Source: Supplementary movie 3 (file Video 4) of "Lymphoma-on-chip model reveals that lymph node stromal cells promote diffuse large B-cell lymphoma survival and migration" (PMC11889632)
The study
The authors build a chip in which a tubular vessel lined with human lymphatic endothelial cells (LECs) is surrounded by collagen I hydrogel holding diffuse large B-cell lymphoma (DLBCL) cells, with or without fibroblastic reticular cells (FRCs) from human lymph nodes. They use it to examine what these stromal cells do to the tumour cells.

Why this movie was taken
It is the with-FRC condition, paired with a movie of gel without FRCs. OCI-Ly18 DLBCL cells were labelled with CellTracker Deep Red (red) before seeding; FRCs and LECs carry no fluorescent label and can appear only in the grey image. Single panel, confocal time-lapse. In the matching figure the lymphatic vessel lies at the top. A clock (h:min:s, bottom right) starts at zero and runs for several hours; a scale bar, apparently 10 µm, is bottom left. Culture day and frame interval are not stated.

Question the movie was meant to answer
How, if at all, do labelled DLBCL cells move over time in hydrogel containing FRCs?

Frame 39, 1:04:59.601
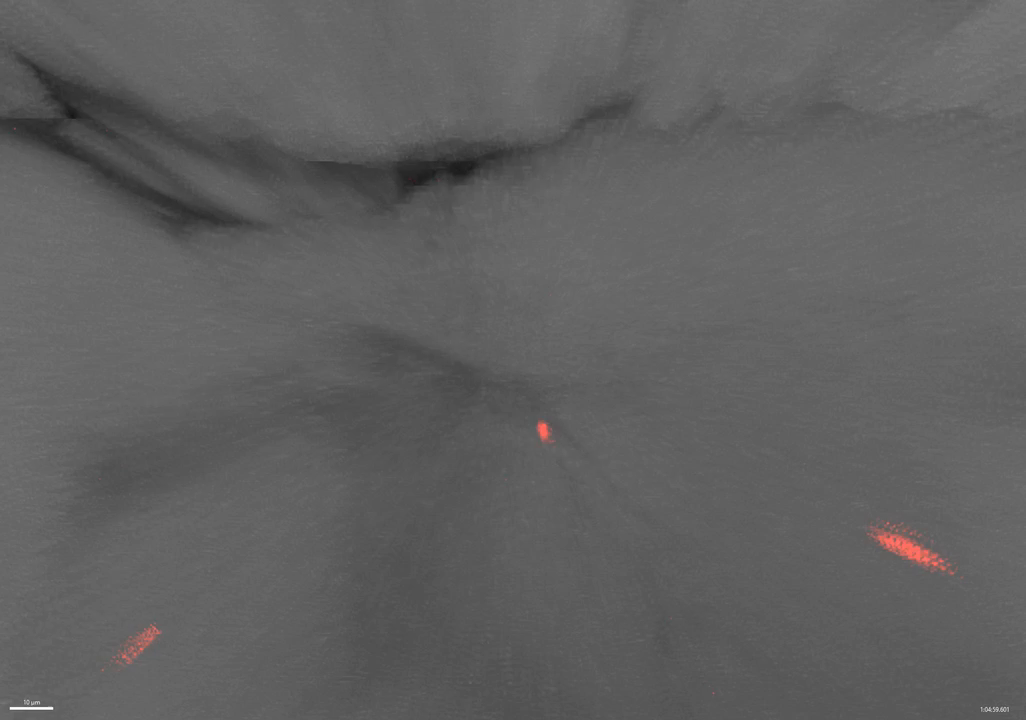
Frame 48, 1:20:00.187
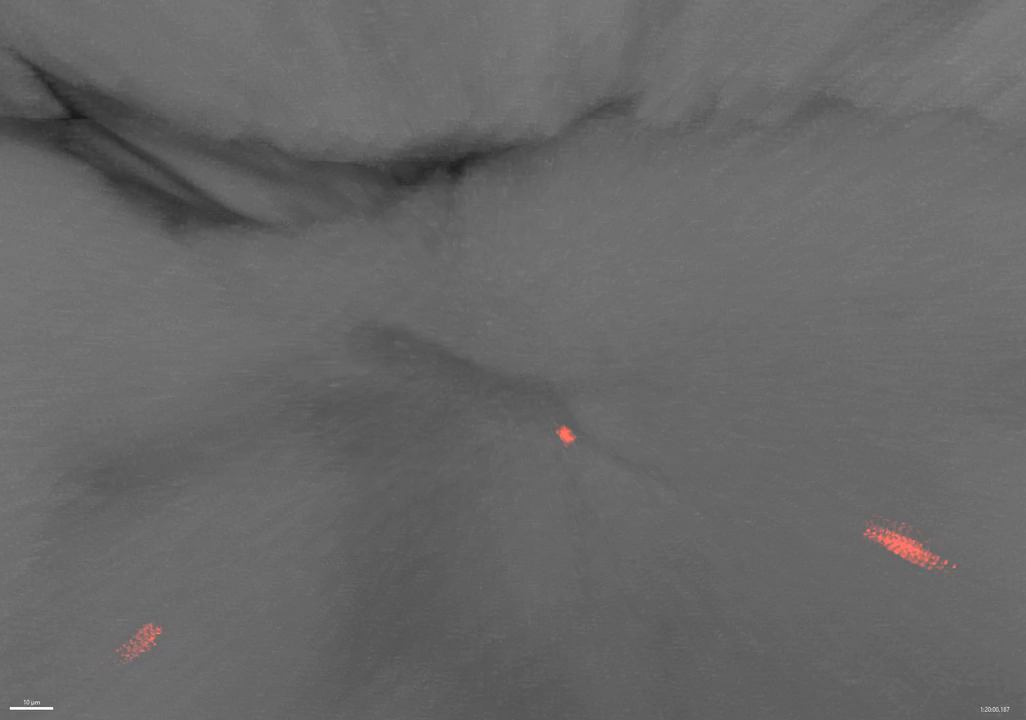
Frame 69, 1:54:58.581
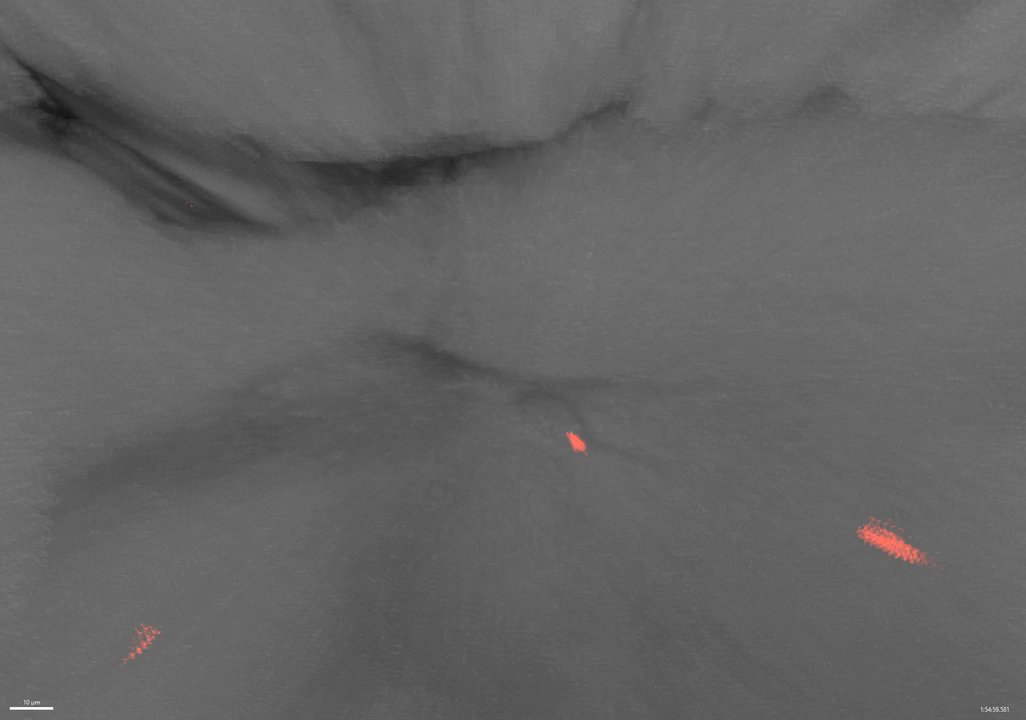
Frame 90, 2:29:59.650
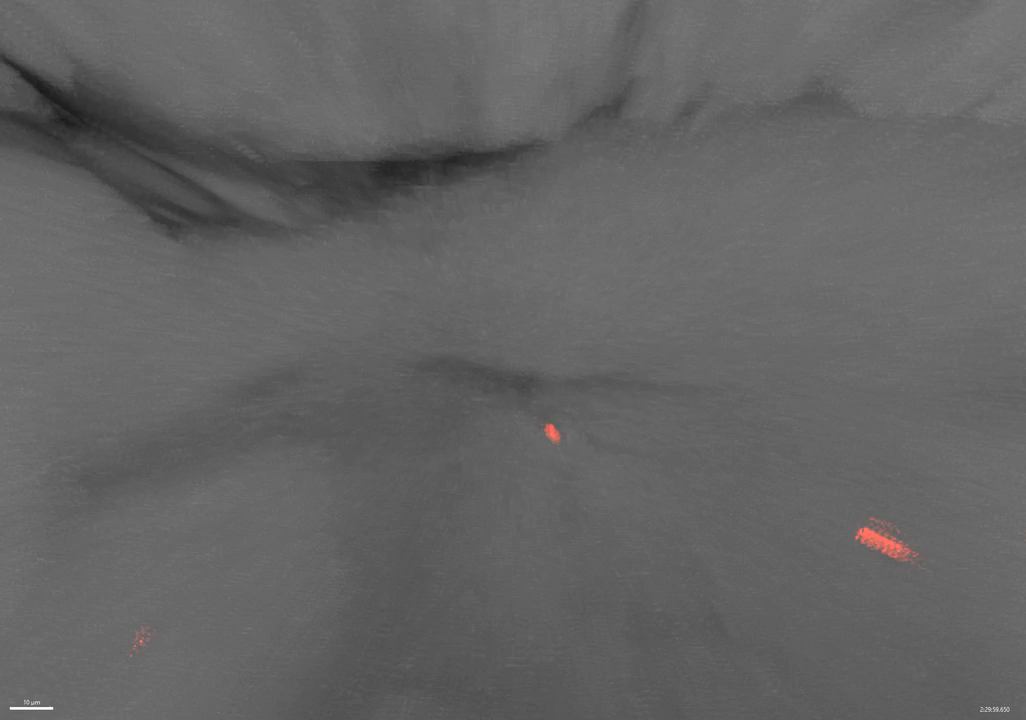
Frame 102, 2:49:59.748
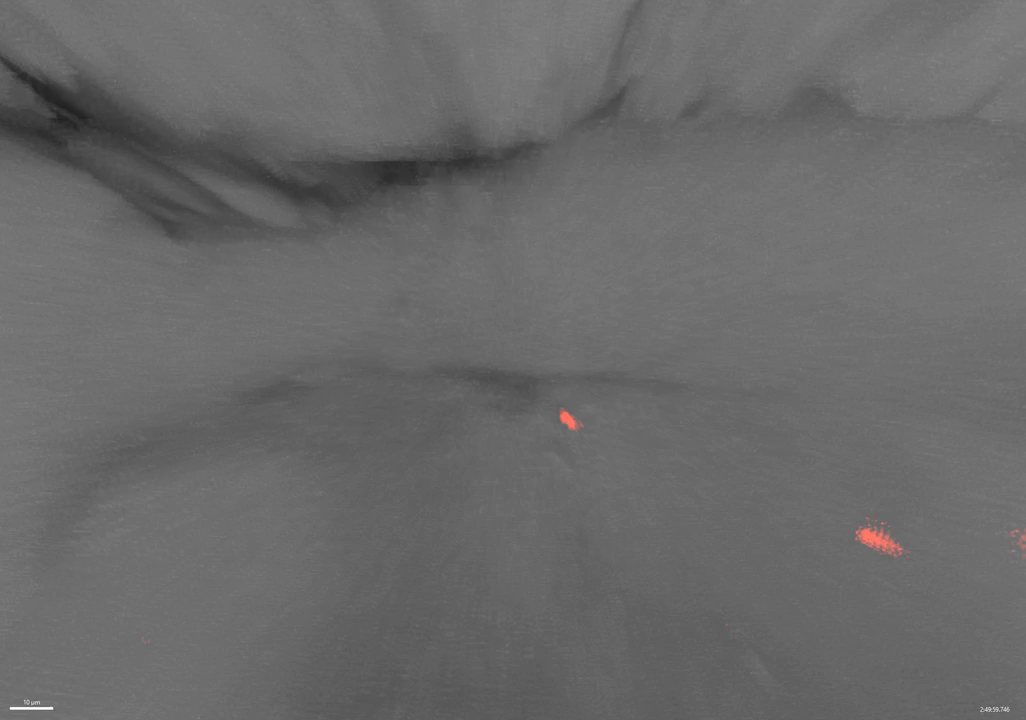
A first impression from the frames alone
The tumour cell's out-and-back trip may be movement in depth rather than lateral reversal. The long axes of the two outer labelled cells point back to one perspective centre near the FRC fork. Between about 1:17 and 2:47 the small cell goes outward and returns almost along one line through that centre. In a perspective rendering, a cell climbing or sinking in the gel would trace such a line. The neighbouring labelled cell stays put, so the movement still looks local. The notes read this phase as lateral creep with reversal and sliding along a process. If it is largely vertical, the lateral speeds and the sliding argument need revision. The cell may have been probing up and down around a process. From about 2:50 to 3:15 the direction from the centre swings clearly, so that part needs some sideways movement. The later run is again closer to radial, so it too may include depth.

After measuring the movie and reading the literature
Tumour cell's out-and-back trip is mainly sideways
A second camera view of the same recording shows that one lymphoma cell's out-and-back excursion beside a stromal-cell process was mainly real sideways movement, not rising and sinking in the gel made to look sideways by the perspective view.

Raw z positions are not published, so the direct test cannot be run. What follows is two-view geometry for one cell and one excursion.

The question was whether a labelled lymphoma cell's trip out and back beside a stromal-cell process, between about 1:15 and 2:45, was really climbing and sinking, made to look sideways by a perspective rendering. The worry was sensible. The view is in perspective: stretched outer cells point to a centre near mid-frame, and over the reader's full window the cell's path is only 18 degrees from the radial direction. Over the core of the excursion, 75 to 140 minutes, it is 26-29 degrees off and its line misses the centre by 48-63 pixels, about the size of the trip.

The second view decides. The companion movie with tracks (3B) shows the same recording with the camera shifted, so that the cell lies on the other side of its centre. A vertical trip would run down and left. The cell goes down and right and returns, 59-66 degrees off radial and in the same direction as in the first view.

Used as a stereo pair, the views should show disparity rising about 30 per cent and falling again if the trip were vertical. It changed by 0 to -3 and then -3 to -5 per cent. Sideways displacement exceeded the depth part in 14 of 15 sliding windows; the exception is the turn at 95-115 minutes, where a small sinking cannot be excluded. One control cell, the outer right one, shows disparity falling nearly in step with its radius, so depth-like change is registered. Its creep probably reflects axial drift or clipping of the stack (inference).

So the ordinary reading stands: this one cell reversed mainly sideways. By eye, a thin process lies beside it on the way out and has faded or withdrawn by its return. Contact, cause, and crawling versus carriage are untested. In the no-FRC movie, 0 of 4 tracked cells made such a trip, too few to attribute it to FRCs.

Fig. 4E already draws this track with its reversal; the text read does not discuss it. Reversal on fibroblast protrusions in collagen is described for carcinoma cells (PMC6342997). Nothing of substance is left as new. One caution: the outer cell's track is drift-like and no drift correction is mentioned in Methods 4.12; any effect on track straightness was not measured.

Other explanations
(1) Mainly vertical trip (the finding): predicts radial motion in both views and disparity about +30% then -25 to -30%; found 0 to -3% and -3 to -5%. About 3%.
(2) Mixed, with a real sinking component near the turn (85-115 min): allowed by up to about 14 px depth-driven in 2 windows, though close to scatter. About 5% that it is large enough to change the reading.
(3) Axial drift: one-way fall in disparity shared with the outer cell (15-75 min: small cell x0.83-0.87, outer x0.91). During the excursion the outer cell changes x0.96 then x0.99, so it cannot make the round trip. About 1%; it is the likely cause of the outer cell's inward creep (inference).
(4) Shape or segmentation error: about 49 px excursion, cell about 25 px long, seen in two separate renderings. About 1%.
Passive carriage on an extending and withdrawing process is a version of the lateral reading and is not separated from active crawling.

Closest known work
PMC6342997 (opened, keyword passages), nearest: carcinoma cells migrate on fibroblast protrusions in 3D collagen and 'sometimes reversed the direction'. Same: tumour cell, fibroblast process, collagen, reversal. Differs: carcinoma, not lymphoma or lymph-node FRCs. Left as new: only that one DLBCL cell does something similar, and the source's own figure already draws it.
PMC11889632 (source, opened): same cell and track.
PMC2933709 and PMC10313378 (not opened; abstract openings only): reticular network as lymphocyte pathway; DLBCL-remodelled FRCs.
One search on z or perspective artefacts gave nothing directly comparable.

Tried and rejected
Radial test with two centre estimates; stereo with focal ratio 0.85, 0.915 (scale bars 43 and 47 px) and 1.0. A depth-free scale fit between views gives 0.90-0.91 with R2 0.91-0.92 for the out and return legs, matching the scale bars. Only one frame per acquisition used (50 acquisitions, each repeated about 3 times). Later run 200-240 min: 64-76 px lateral, -26 to -14 px depth-driven, so mainly lateral with some possible sinking; the first reader's suggestion that it 'may include depth' stays open there.

